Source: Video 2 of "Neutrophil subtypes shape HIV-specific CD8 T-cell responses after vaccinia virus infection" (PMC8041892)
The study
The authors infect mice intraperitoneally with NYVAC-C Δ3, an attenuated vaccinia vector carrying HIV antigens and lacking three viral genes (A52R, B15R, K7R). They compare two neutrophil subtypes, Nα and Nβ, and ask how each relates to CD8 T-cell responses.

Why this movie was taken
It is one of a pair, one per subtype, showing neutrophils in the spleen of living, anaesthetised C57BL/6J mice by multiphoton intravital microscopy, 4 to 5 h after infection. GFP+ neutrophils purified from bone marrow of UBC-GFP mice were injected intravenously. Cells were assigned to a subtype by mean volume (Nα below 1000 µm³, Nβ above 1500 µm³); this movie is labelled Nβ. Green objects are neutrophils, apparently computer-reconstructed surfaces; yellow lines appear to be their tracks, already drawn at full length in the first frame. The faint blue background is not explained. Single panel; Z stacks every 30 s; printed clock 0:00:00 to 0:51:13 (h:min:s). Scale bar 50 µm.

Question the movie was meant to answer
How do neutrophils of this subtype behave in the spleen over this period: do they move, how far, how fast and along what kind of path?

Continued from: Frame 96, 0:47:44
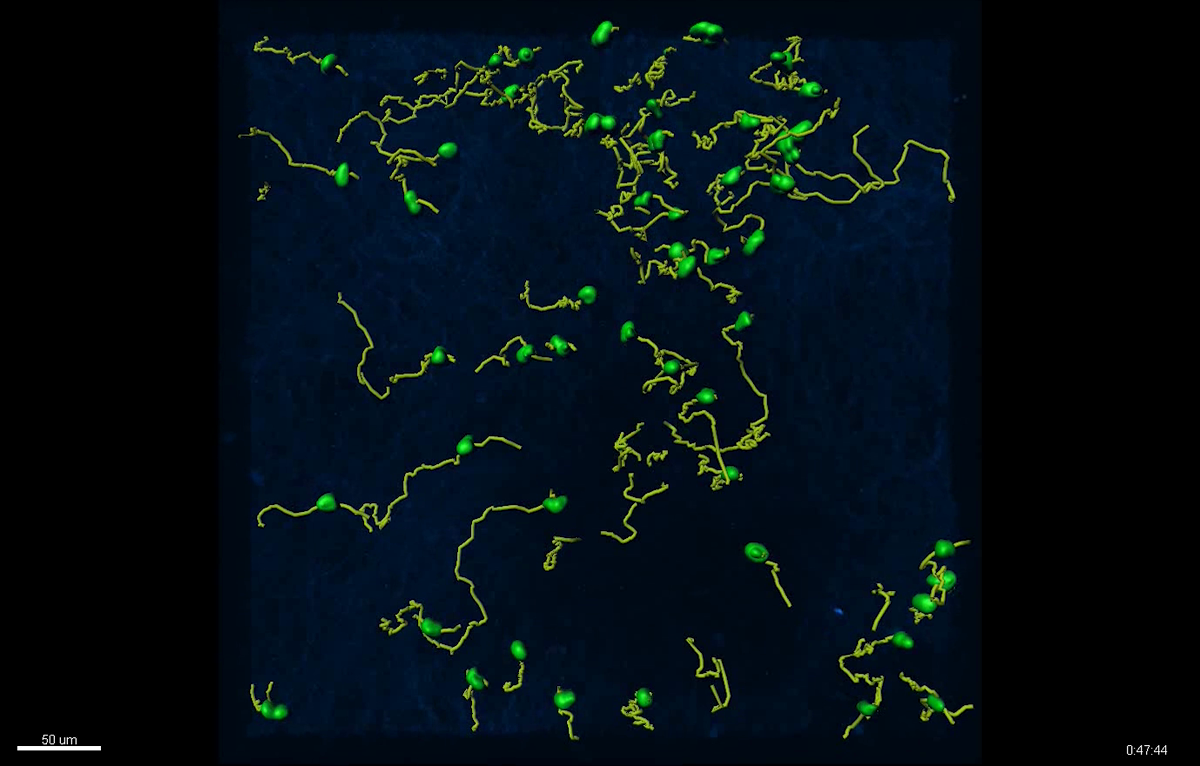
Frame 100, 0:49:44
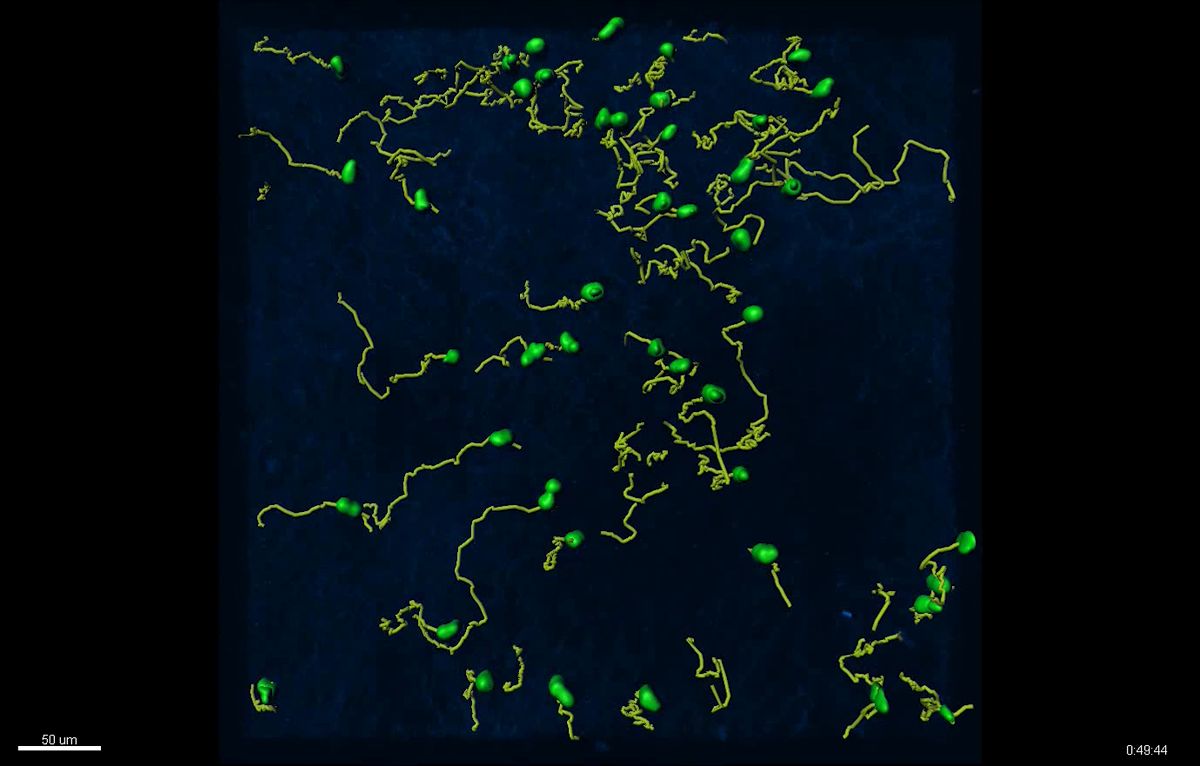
The Nβ neutrophils remain mostly local, but the lower-left crawler shows how one may turn. A small lobe appears beside its crescent-shaped body and joins it within another 30 s to form a hooked cell. The old arm is then lost, leaving a dumbbell almost at right angles to its earlier path, though its centre has moved under 10 µm. That order supports a new actin-driven front before myosin-driven rear retraction; a second cell alongside is less likely given the continuous hook.

The left-hand crawler advances about 22 µm, fastest in the last 30 s; the 4–6 µm shift shared by slow cells explains only part of this. Near the centre, the recent arrival's surface is joined by another ahead, and only the forward one remains, about 20 µm on. This repeats the earlier leading-lobe pattern, though two cells exchanging through depth remains possible.

Visible surfaces fall further, from about 48 to 44, with several dense-group cells vanishing at different moments. The larger sideways shift and brighter background at the same time point to moving tissue rather than emigration.

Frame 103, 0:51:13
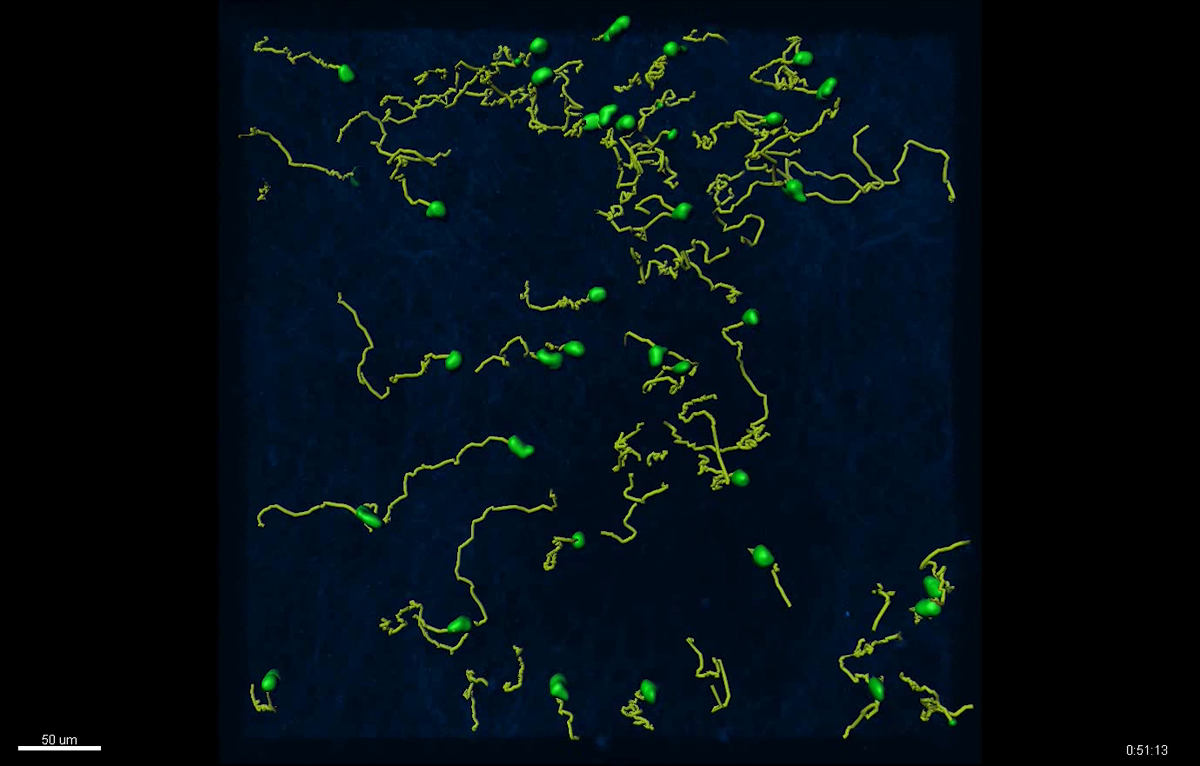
The Nβ neutrophils still behave as at the start, a few crawling and most nearly still, but fewer remain in view: about 36, down from 44 in 90 s. The background has also brightened, so the tissue has probably shifted in depth. The far-left cell resumes its run, changing from a dumbbell to a slim body as it covers about 15 µm, only 2–4 µm of it shared drift. It reaches the place where the left-hand crawler started, perhaps along a common tissue path. That crawler advances about 14 µm, fastest and most elongated in the last 30 s; its brief shrinkage to a crescent and quick recovery suggest a depth or reconstruction dropout.

The lower-left crawler's dumbbell becomes one elongated body within 30 s, then disappears, so whether its turn would have continued is unknown. Another surface shrinks at the right edge before vanishing, which suggests exit.

Over 51 minutes, these neutrophils mostly alternate holding with crawling at about 5–10 µm/min, rarely bursting to 20–30. Without a shared destination, individual searching remains the likelier reading, though the movie cannot show what they seek or whether they meet T cells.

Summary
Donor neutrophils of the larger Nβ class crawled individually through the spleen 4 to 5 h after vaccinia-vector infection, alternating pauses with runs. In other work, neutrophils move this way by actin-driven protrusion and myosin-driven rear retraction. Stretching before advance fits that here, though molecules were not imaged.

At 0:00:00 about 45 cells lay patchily in the tissue. Within five minutes a minority were crawling, while most stayed near their starting points. Runs stopped and restarted: one cell sprinted near 30 µm/min by 0:15:10, a resting lower-right cell darted off before 0:25:17, and another burst from rest by 0:41:16. The right-edge cell turned by 0:25:17, then ran until it stalled among other neutrophils by 0:41:16. A long-confined cell left at 0:28:49, so holding was reversible. Contacts formed and broke, the longest separating by 0:28:49. Visible cells rose to about 60 by 0:44:45, then fell to about 36 by 0:51:13 as drift increased and the background brightened. This late loss mostly fits a depth shift, not emigration. Behaviour stayed mixed, with no common destination.

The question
Nβ neutrophils do move, but unequally. The right-edge cell shifted about 75 µm net between 0:21:44 and 0:33:49. The left-hand crawler shifted about 90 µm between 0:21:44 and 0:51:13, some 17 µm of it drift, and the lower-left crawler about 110 µm by 0:48:14. A bottom neutrophil, if one continuous cell, stayed within roughly 25 µm throughout. Runs were typically 5–10 µm/min, briefly 20–30; averages including pauses were about 2–4 µm/min after removing drift. Paths ranged from persistent curves to tight knots, without shared direction.

The movie answers the question partly. Projected paths, tissue drift and incomplete tracks limit population values. The paired Nα movie shows the same field, and its isolated tracks are shorter, none spanning more than about 70 µm. That hints at a subtype difference, but volume sorting of partly captured cells could contribute. Without an uninfected spleen, infection-specific behaviour cannot be judged.

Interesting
1. Nβ neutrophils left some territories almost empty throughout, notably the middle right, while runs led into a dense upper-right group. A few smaller Nα cells crawled in that same empty area in the paired movie, so it is neither unimaged nor closed to neutrophils. Compartment borders or local retention could explain the pattern; its cause is uncertain. Labelling marginal-zone macrophages, B and T cells and vessels would test it.

2. Different neutrophils used overlapping routes: the right-edge cell reached an earlier crawler's path at 0:30:50, and the far-left cell reached the left-hand crawler's starting place at 0:51:13. Cues left by earlier cells, or corridors like the perivascular ones that guide splenic T cells (PMC7237890), could guide them. Yet neutrophils are generally thought not to follow fixed tissue paths (PMC9038224). Confidence is low, because depths may differ. Three-dimensional tracks with labelled stroma and vessels, compared with randomised paths, would test this.

3. Some neutrophils turned after a second lobe or sideways stretch (0:38:47, 0:49:44), suggesting a new front forms before the old rear retracts. Confidence is moderate, as rendered surfaces hide fine protrusions and a second cell could mimic a lobe. Faster raw imaging of an F-actin reporter, with myosin inhibition, would test the sequence.

